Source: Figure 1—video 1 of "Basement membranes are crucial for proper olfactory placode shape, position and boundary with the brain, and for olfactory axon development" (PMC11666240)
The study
The authors examine the role of Laminin γ1, a component of basement membranes (BMs, thin sheets of extracellular matrix), in the development of the zebrafish olfactory placode (OP), the adjacent brain and the olfactory axons, using imaging of live and fixed embryos and a Laminin γ1 mutant.

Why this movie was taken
It is part of the basic description of Laminin distribution during OP coalescence, when cell movements gather the OP into a compact cluster beside the brain. A live TgBAC(lamC1:lamC1-sfGFP);Tg(cldnb:Gal4;UAS:RFP) embryo is filmed by confocal microscopy; no mutation or treatment is mentioned. Green: Laminin γ1-sfGFP under its own promoter. Magenta: cytoplasmic RFP in OP cells and peridermal skin cells; labelling can be mosaic. One z-section, dorsal view, left side only; anterior up, lateral left. Pink arrowheads mark the brain BM, yellow arrowheads the OP BM; grey dots mark mesenchymal cells, yellow dots some OP cells. The movie starts at 17 hours post-fertilisation, one frame per 10 min; clock in minutes. Opens with a title card. Scale bar 25 µm.

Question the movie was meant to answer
Where is Laminin γ1 found around the brain and OP, and in which cells, and does this change over time?

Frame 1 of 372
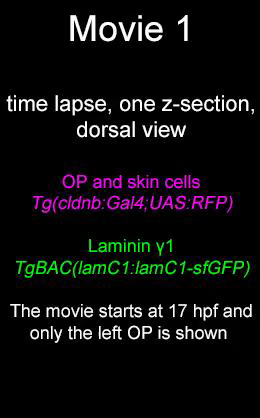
The system is the left olfactory placode of a zebrafish embryo: a strip of ectodermal cells beside the forebrain that gathers into a compact cluster, whose neurons later send axons into the brain. Earlier work showed that cells at the strip's ends actively converge along the anteroposterior axis, while lateral movements help bring out the axons. Brain, placode, overlying skin and migrating mesenchymal cells, including neural crest, are packed closely together here, and basement membranes can separate the tissues, anchor cells through integrins or dystroglycan, and give migrating cells a substrate.

Laminin is secreted as an αβγ trimer, and most trimers contain γ1, so Laminin γ1-sfGFP should mark both assembled matrix, as thin lines along tissue borders, and producing cells, as signal inside them. Cytoplasmic RFP from cldnb:Gal4 identifies placode and peridermal cells. Together they can show which surfaces carry Laminin, which cells probably make it, and whether the placode's sheet is already continuous or is built up during coalescence.

Only the title card is visible, so no tissue state can be read yet. It sets the start at 17 hpf, when coalescence is expected to be under way, and a single optical section will show Laminin only where it crosses that plane.

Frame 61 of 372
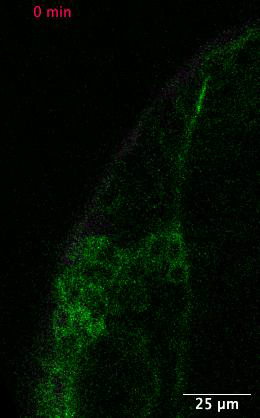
At 17 hpf, the brain already has a Laminin-bearing surface, whereas the placode beside it has no continuous sheet of its own in this section. Laminin γ1-sfGFP forms a thin line along the forebrain's lateral edge, sharp anteriorly and fainter and more diffuse posteriorly. The basement membrane may be less mature there, or may cross the plane obliquely.

The wedge between brain and skin, where the placode should lie, has only weak, scattered signal. RFP is barely detectable, mainly along the skin, so the placode is identified by position for now.

The strongest cellular signal is in a group of cells just posterior to the wedge, reaching from the skin to the brain and flanking a dark, rounded structure that is probably the eye. Their signal surrounds dark centres, as expected for Laminin in the secretory pathway around unlabelled nuclei. Those beside the brain and eye are probably mesenchymal cells, perhaps neural crest, which in earlier work follows and then surrounds the posterior placode (PMC5561127). Those under the skin could instead be posterior placode cells, since RFP is still too weak to tell. Whether either group supplies the placode's matrix cannot be told from one time point.

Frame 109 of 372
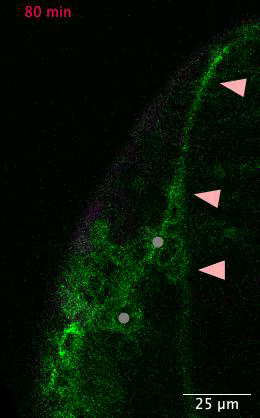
The brain's basement membrane is becoming more continuous, while the placode still lacks a sheet of its own. Over 80 minutes the Laminin line gradually extends around the anterior forebrain and strengthens along the placode-facing side; posteriorly it stays fainter. Continued deposition and assembly on the brain surface would explain this, although a changing tissue angle in the single section could contribute.

The authors' grey dots support the mesenchymal identity of the Laminin-containing cells. The medial ones advance anteriorly, by roughly 10 µm over the last 40 minutes, while cells near the skin keep their position, so this is not simple drift. By 80 min, signal around dark centres lies between the posterior placode and the brain, as if these cells are wedging in along the brain's surface. They may use that membrane as a substrate, add Laminin to it, or both.

The oblique band bordering the posterior placode is broad and merges with these cells, so it cannot yet be called placodal basement membrane.

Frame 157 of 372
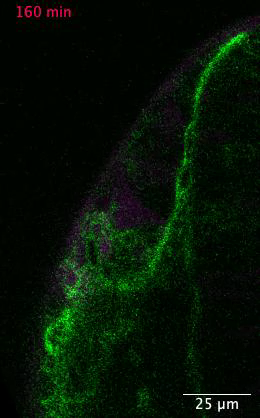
The placode is acquiring a Laminin boundary of its own, beginning on its posteromedial side. The broad oblique band condenses between 100 and 140 min into a thin line that leaves the placode-facing brain border and curves toward the skin, while a fainter line continues posteriorly along the brain. Local assembly of secreted Laminin would explain this sharpening, and the two lines probably represent placodal and brain membranes. A contribution from the eye's membrane cannot be excluded.

Where the lines meet, Laminin outlines a small dark-centred space that narrows but barely advances, probably a mesenchymal cell squeezed between the two surfaces. Anteriorly, the brain's sheet becomes stronger and smoother.

Placode cells may also make Laminin: on the placodal side of the new line, cells near the skin contain diffuse signal, and from about 100 min some of them surround an RFP-filled centre with it. This favours a placodal identity for at least part of the Laminin-rich group under the skin. Production is not uniform, since a neighbouring RFP-filled, probably placodal area has little Laminin.

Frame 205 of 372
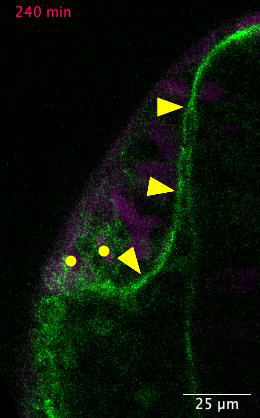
The placode now has a largely continuous Laminin sheet on its medial and posterior faces, which the authors' yellow arrowheads identify as its own basement membrane. The posterior band, still fuzzy at 160 min, sharpens by about 200 min and curves into a cup reaching almost to the skin. No comparable line appears on the skin-facing side in this section, so assembly looks polarised toward neighbouring deep tissues.

Placode and brain membranes run as closely paired lines. A dark-centred space between them, still midway along the cluster at 190 min, is replaced by a larger one about 15 µm more anterior at 200–210 min, and neither is obvious by 240 min. A mesenchymal cell may move quickly through this corridor, but two cells crossing the plane in turn fit the jump as well.

The yellow dots support Laminin production by placode cells: Laminin surrounds RFP-filled centres, as expected for secretory compartments around nuclei. A strongly RFP-positive neighbour that elongates alongside contains little, so supply within the placode remains uneven, and mesenchyme may still contribute. From about 200 min an RFP-positive profile also lies inside the brain, just within its anterior sheet. It is probably a neuroepithelial cell that expresses the reporter, so RFP alone does not prove placodal identity.

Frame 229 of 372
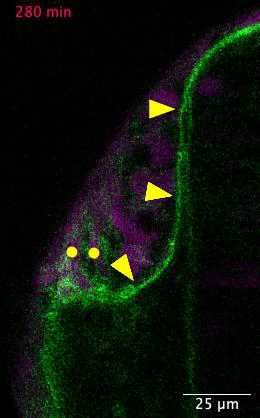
The placode's basement membrane is now being maintained and refined, while cells at its posterolateral corner still hold much of the Laminin. The medial sheet stays continuous and distinct from the brain's, and the faint signal in the angle where the two diverge fades, leaving a clearer gap. Posterolaterally the border remains broad, probably because Laminin-rich cells abut the sheet.

One cell at that corner changes quickly. Its RFP-filled centre becomes enclosed by Laminin between 250 and 260 min, forms a bright, round ring about 10 µm across at 270 min, and is lost by 280 min. The overlap with RFP strengthens the case that placode cells make Laminin, with the ring probably being its secretory compartments. Rounding for mitosis could explain the brief shape, but no daughters are seen; death or passage through the section is also possible.

Beside the eye, dark-centred Laminin-positive cells give way to a narrower band. Its Laminin signal does not increase, so this is no evidence of matrix accumulating; mesenchymal cells may have flattened or simply lie outside this section.

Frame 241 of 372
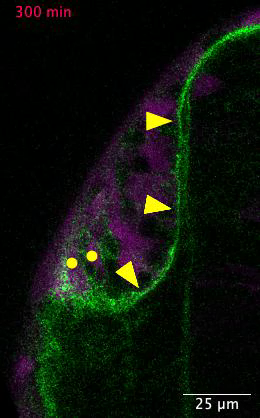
The placode keeps its basement membrane while cells within the cup rearrange against it. The medial sheet stays continuous and paired with the brain's, with a thin dark gap still resolvable anteriorly. The posterior floor becomes broader and fuzzier by 300 min, whereas the posteromedial curve stays sharp. New Laminin at the surface of producing cells or a more oblique cut through the sheet could explain this.

The strongly RFP-positive, Laminin-poor cell or cell group widens and fills more of the posteromedial cup, probably as placode cells pack together, although cells entering the section would look similar. At the posterolateral corner, the rounded Laminin patch seen at 280 min gives way to narrow streaks between RFP-filled areas. This fits Laminin in the secretory compartments of tightly packed, elongated placode cells.

Beside the eye, the Laminin band widens again and shows small dark centres from 290 min, so mesenchymal cells probably still pass through this plane.

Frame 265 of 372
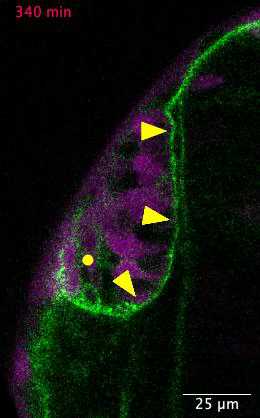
The placode and brain membranes separate more clearly at the anterior end of the cluster, so the placodal sheet becomes recognisable there as a surface of its own. Until 320 min the paired sheets merge anteriorly along a smooth curve. By 330 min a corner appears there, and by 340 min it is a small point directed toward the skin, with a clear gap of about 4 µm between the two sheets just behind it. The point stops well short of the skin, so the cluster's front is not enclosed. Placode cells rounding up could fold the sheet this way, or brain growth just anterior could push it outward; new deposition may add to either.

The posterior floor, broad at 300 min, sharpens from 310 min into a thin, speckled line distinct from the Laminin beside the eye. This favours a changing cut or local remodelling over steady thickening there.

Within the cup, RFP-positive cells extend narrow strips between unlabelled neighbours toward the medial sheet by 340 min, probably elongated cell bodies or processes contacting it. Laminin persists as streaks posterolaterally, so these placode cells probably still produce it.

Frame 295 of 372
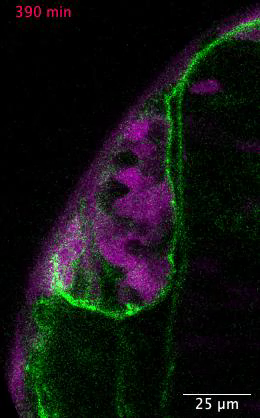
The placode keeps its basement membrane while cells inside press more broadly against it. The narrow RFP-positive extensions in the posteromedial cup widen gradually and, by 380–390 min, form a broad block along the sheet, with the unlabelled gaps shrinking. Tighter packing could explain this, as could rising RFP or cells entering the section. These cells hold little Laminin, yet the sheet beside them persists, so it may be supplied from elsewhere or be long-lived.

The anterior sheet bends toward the skin around 370 min, opening its distance from the brain's sheet to about 7 µm, then straightens by 390 min to about 4 µm, as if cells or brain growth push on a flexible matrix. Its corner still does not extend to the skin. Posteromedially, placode and brain sheets draw closer. A Laminin-rich stretch of the placodal sheet there, already present at the start of this interval, shortens to a small spot from 350 min, perhaps a fold or local deposit.

Posterolateral cells still surround RFP-filled centres with Laminin. Beside the eye, the lateral Laminin band partly sharpens into a line, suggesting assembly or a changing cut.

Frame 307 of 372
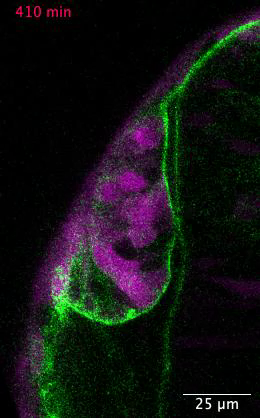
Placode cells in the posterior cup are now more clearly elongated, with one end on the basement membrane. By 410 min an RFP-filled, Laminin-poor cell or cell group forms a smooth oblique column reaching the posteromedial sheet. Beside it, Laminin outlines dark-centred wedges that are broad on the posterior floor and taper toward the skin. These wedges contain little RFP, but their place inside the cup suggests they are unlabelled placode cells making Laminin, as expected with mosaic labelling. Their shape suggests an epithelial-like arrangement with bases on the sheet, although a shifted section could expose it.

The broad RFP-positive block separates as unlabelled areas reappear along the medial sheet, so my tighter-packing explanation looks weak.

The placodal sheet now meets or nearly meets the brain's midway along the cluster, then diverges posteriorly; cell rearrangement may be bending it. A bright deposit persists in the floor. Beside the eye, the Laminin line broadens again, favouring a changing cut or cells crossing the plane over steady assembly.

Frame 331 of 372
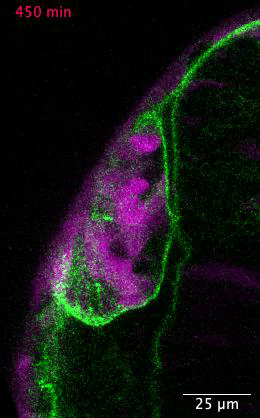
The placode gains Laminin around its anterior end. From about 430 min, diffuse signal gathers ahead of the most anterior RFP-filled cell, and by 450 min it has more than doubled and forms an arch with a darker centre, running from the medial sheet almost to the skin. This may be the placodal membrane extending around the front of the cluster, although the arch is still fuzzy and could be a Laminin-producing cell rather than assembled membrane.

The brain and placode sheets still touch midway, but just posterior to the contact the brain's sheet begins to bow into the brain by 430 min and clearly does so from 440 min, widening the space there from about 4 to 6–7 µm. A mesenchymal cell squeezing through, or local tension at the contact, could do this; no cell is resolved there.

In the cup, the Laminin-outlined wedges lose their clear outlines and become speckled, while the posterolateral floor thickens, consistent with ongoing secretion or an oblique cut. Laminin outlines a cell beside the medial sheet around 420 min and another mid-cluster around 430 min, where a short bright streak appears by 450 min, so production may extend beyond the posterior cells.

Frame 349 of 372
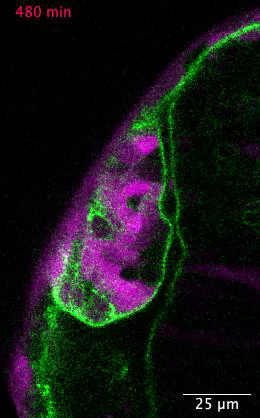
Laminin production now clearly extends into the middle of the placode. The short streak seen at 450 min becomes a patch at 460 min, a compact bright deposit at 470 min and, by 480 min, part of a Laminin outline around a dark centre. This is probably one cell with Laminin in secretory compartments around its nucleus and a brighter, perhaps Golgi-rich, side, although a second cell could have entered the plane.

A small RFP-positive spot, 2–3 µm long, appears between the placodal and brain sheets by 460 min and stays at the same level through 480 min, directly opposite RFP-positive placode cells. It is probably a placode cell process or early axon that has passed the placodal membrane, although no RFP joins it to the cluster in this plane.

Between 470 and 480 min, the two sheets spread around a lens-shaped pocket between this spot and their midway contact, with the placodal sheet bowing inward to leave about 7 µm. A cell squeezing anteriorly could deform both flexible sheets, but none is resolved.

The posterior floor thins back to a sharper line, arguing against lasting thickening. The anterior arch fills with diffuse signal and does not sharpen, so a Laminin-producing cell now seems likelier than membrane closure.

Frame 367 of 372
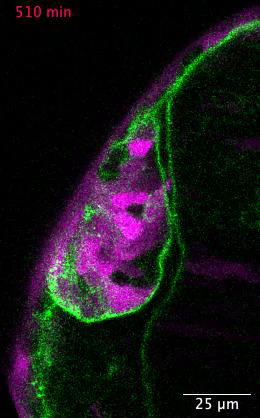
A placode process now appears to cross the placodal membrane. The RFP-positive spot between the two sheets keeps its place and brightens from 490 to 510 min, and RFP runs from the cluster through the placodal sheet to it without a break. Laminin in that sheet is about a third weaker just there, although dips of this size also occur elsewhere. In another embryo of this study, filmed from the front, a gap forms in the placodal membrane as an exit point. In earlier work olfactory axon tips stay anchored at the brain surface while cell bodies move away (PMC5561127). This is therefore probably an early axon or bundle at an exit point, but RFP is not seen continuing into the brain, and a broad cell process is possible.

The lens-shaped pocket is gone by 490 min and the sheets there run closely paired again, so they behave as flexible sheets. Posterior to the contact, the brain's sheet stays bowed.

The mid-cluster cell forms a clear Laminin ring at 490 min and leaves only a small patch by 510 min, probably by leaving the section. Other Laminin outlines surround an RFP-positive centre beside the medial sheet and dark centres near the skin anteriorly. The anterior arch sharpens along its skin-facing edge, so membrane closure is possible again.

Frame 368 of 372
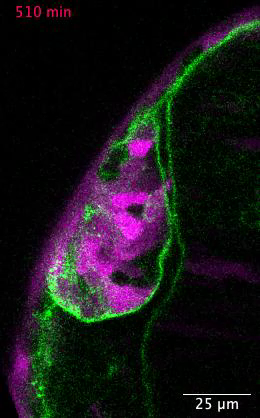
The placode and brain show no change here, because the clock still reads 510 min and the same time point is simply held. The paired membranes, the Laminin-outlined cells near the skin and the RFP-filled cells are all as before.

This adds no evidence that any of them is stable. The RFP-positive spot between the two sheets is already known to persist, having kept its place since about 460 min, which makes a fragment passing through the section unlikely. Whether it is an axon, and whether it enters the brain, stays open, as does whether the newly sharpened anterior Laminin edge will last.

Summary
Laminin γ1 is secreted by cells and assembled into basement membranes that separate the brain from the placode coalescing beside it. At 17 hpf (0 min) the brain already carried a Laminin line, while the placode had no continuous sheet. By 80 min, Laminin-positive mesenchymal cells had advanced anteriorly by about 10 µm, probably between the posterior placode and the brain. Between 100 and 140 min a diffuse band condensed posteromedially into a thin line, and by about 200–240 min a cup of Laminin lined the placode's medial and posterior faces, paired with the brain's sheet. Local assembly of secreted Laminin probably drove this, from placode cells, mesenchyme or both. From 330 min the two sheets parted at the anterior end, and from 430 min Laminin gathered around the front of the cluster, but closure there stayed uncertain. Inside the cup, some placode cells were elongated with one end on the sheet. Laminin-rich cells, at first posterolateral, appeared mid-cluster by 450–490 min and anterolaterally by 510 min. The two sheets touched midway from about 410 min and bowed apart on either side of the contact. From about 460 min an RFP-positive process, probably a placode axon, lay between them.

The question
The movie answers this partly. It clearly shows Laminin γ1 on the brain surface from the start (frame 61) and a later sheet on the placode's medial and posterior faces (frames 157, 205, 265), so its distribution changes during coalescence. It supports intracellular Laminin in mesenchymal cells (frames 61, 109) and in some placode cells, where Laminin surrounds RFP-filled centres (frames 157, 205, 229, 367); unlabelled cells within the cup are probably placodal too (frames 307, 349, 367). Which cells supply each membrane is not shown. Mosaic RFP, also present in some brain cells, leaves some identities open, and one section of one embryo cannot establish gaps, anterior closure or whether production truly spreads.

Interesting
1. Laminin assembly looks polarised. Placode cells near the skin contain Laminin, yet most of the skin-facing side never forms a comparable sheet in this section. Receptors may be restricted to basal surfaces, or secretion directed there. The pattern is clear in this plane, but frontal views of other embryos in the study show Laminin lines under parts of the skin, so it may not hold everywhere. Test: image integrins, dystroglycan and polarity markers in 3D, and disrupt the receptors mosaically.

2. The paired membranes deform: an anterior pocket about 7 µm wide at 480 min was gone by 490 min, whereas the brain sheet's bow posterior to the contact, present from 430–440 min, lasted to the end. Passing cells or local tension could do this; neural crest cells are seen between placode and brain in another movie of the study. The shape change is clear, but a shifting section could contribute. Test: fast volumetric imaging with a mesenchymal reporter, plus laser cuts to measure recoil.

3. An RFP-positive spot 2–4 µm long lay between the sheets at one level from about 460 to 510 min, growing brighter. From 490 min RFP joined it to the placode through a slightly Laminin-poor stretch of the placodal sheet, as expected at an axon exit point. I am fairly sure it persists, moderately sure it is an axon, and unsure that the sheet is open, since dips of similar size occur elsewhere. RFP profiles inside the brain, one from about 200 min and a streak from about 400 min, are probably labelled neuroepithelial cells, which control brains carrying this reporter also show. Test: a membrane-tagged neuronal reporter imaged with Laminin in 3D over later hours.

